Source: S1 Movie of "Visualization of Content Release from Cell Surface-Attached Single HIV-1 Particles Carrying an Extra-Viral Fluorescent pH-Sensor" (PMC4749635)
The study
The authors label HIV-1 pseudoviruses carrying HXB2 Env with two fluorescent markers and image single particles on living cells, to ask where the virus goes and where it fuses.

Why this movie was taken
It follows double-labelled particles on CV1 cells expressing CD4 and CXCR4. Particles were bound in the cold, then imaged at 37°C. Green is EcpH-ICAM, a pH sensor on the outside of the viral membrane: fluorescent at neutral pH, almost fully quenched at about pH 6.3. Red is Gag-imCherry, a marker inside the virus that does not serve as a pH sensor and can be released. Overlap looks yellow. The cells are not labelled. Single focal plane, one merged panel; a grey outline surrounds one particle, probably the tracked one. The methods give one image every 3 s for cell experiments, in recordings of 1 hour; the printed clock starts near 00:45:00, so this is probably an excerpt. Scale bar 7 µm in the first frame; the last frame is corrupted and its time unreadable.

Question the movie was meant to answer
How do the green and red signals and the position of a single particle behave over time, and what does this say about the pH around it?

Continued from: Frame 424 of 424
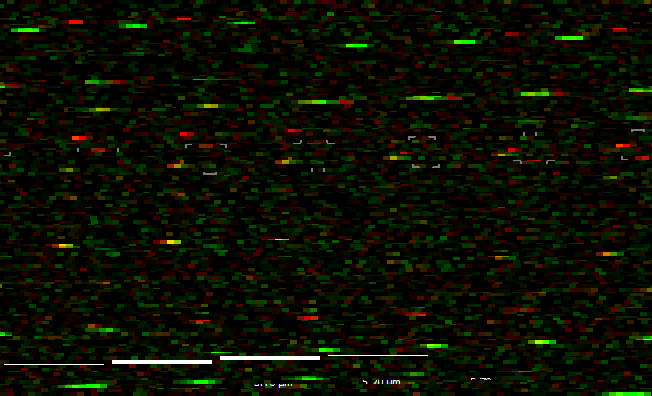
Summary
HXB2 Env can refold without acid, so fusion may occur at the cell surface or after endocytosis. EcpH-ICAM reports pH outside the virion, while Gag-imCherry marks its contents. The outlined virion carried both signals until about 47:33, then lost its sensor signal over roughly 15 seconds while Gag stayed equally bright, probably in an acidifying endosome. The sensor returned within one 3-second interval at 49:27–49:30 and was quenched again by 49:45. It returned as abruptly at 53:30–53:33, stayed bright through 54:03 and was near background by 54:12, then remained so to the end at 1:00:00. The virion was mostly confined, with a run at 55:06–55:18, another near 56:24–56:48 and a 2.5 µm jump at 58:42–58:45, probably when a motor moved its carrier. Gag dimmed and recovered but never showed a lasting loss. Neighbouring virions moved microns with sensor intact. The distorted frames after 1:00:00 replay 53:54–1:00:00 and add no new events.

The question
Largely answered for this particle. The sensor switched off and on while Gag stayed, fitting surroundings that went from near neutral to acidic with two brief neutral returns. Frames 52–57 show the first loss, 90–91 the first recovery, 94–96 the second loss, 171–172 the second recovery and 182–185 the third loss. Bright neighbours argue against general bleaching. The virion moved less than a micron around each switch, and its later runs brought no pH change. Exact pH is not given, and one plane with unlabelled cells cannot prove endosomal location. The outline's loss at 56:09 and the jump at 58:45 leave small doubts about later identity. Fusion is not shown: in the study's second movie, release appears as complete Gag loss while the sensor stays bright, and nothing similar occurs here. Immature particles can retain marker (PMC3739801), so such a fusion could be missed. In related work, HIV-1 particles whose sensor was quenched did not go on to fuse (PMC10510587, other Env and cells).

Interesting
1. The carrier probably alternated between acidic and neutral states, with neutral phases of about 12–15 and 33 seconds. Recovery took one frame, losses 6–15 seconds, and the recovered sensor was at least as bright as at the start, about a third brighter the second time. An abrupt opening to the medium or fusion with a neutral vesicle, followed by renewed pumping, would fit; the first phase may already have been slightly acidic. Confidence is moderate: this is one particle. Bafilomycin, Rab5/Rab11 markers and brief external pH steps could separate these; in CV-1 cells, acidification of retrovirus-carrying endosomes coincides with Rab5 arrival (PMC4065388).

2. Acidification seems uncoupled from long-range movement: the tracked virion acidified while confined, yet neighbours travelled several microns near neutral pH. Local maturation may suffice, or the neighbours may be on the surface. Confidence is moderate for the uncoupling, low for its cause. Nocodazole and external acid steps, across many tracks, would test it.

3. Gag-only particles repeatedly approached double-labelled virions without quenching them, for example at 51:33 and 57:15. If Gag-only carriers are acidic, contact occurred without lumen mixing; they may simply lack sensor. Confidence is high for lack of quenching, low for tethering. Ammonium chloride should reveal quenched sensor; three-dimensional imaging with microtubule labelling would test tethering against passing.

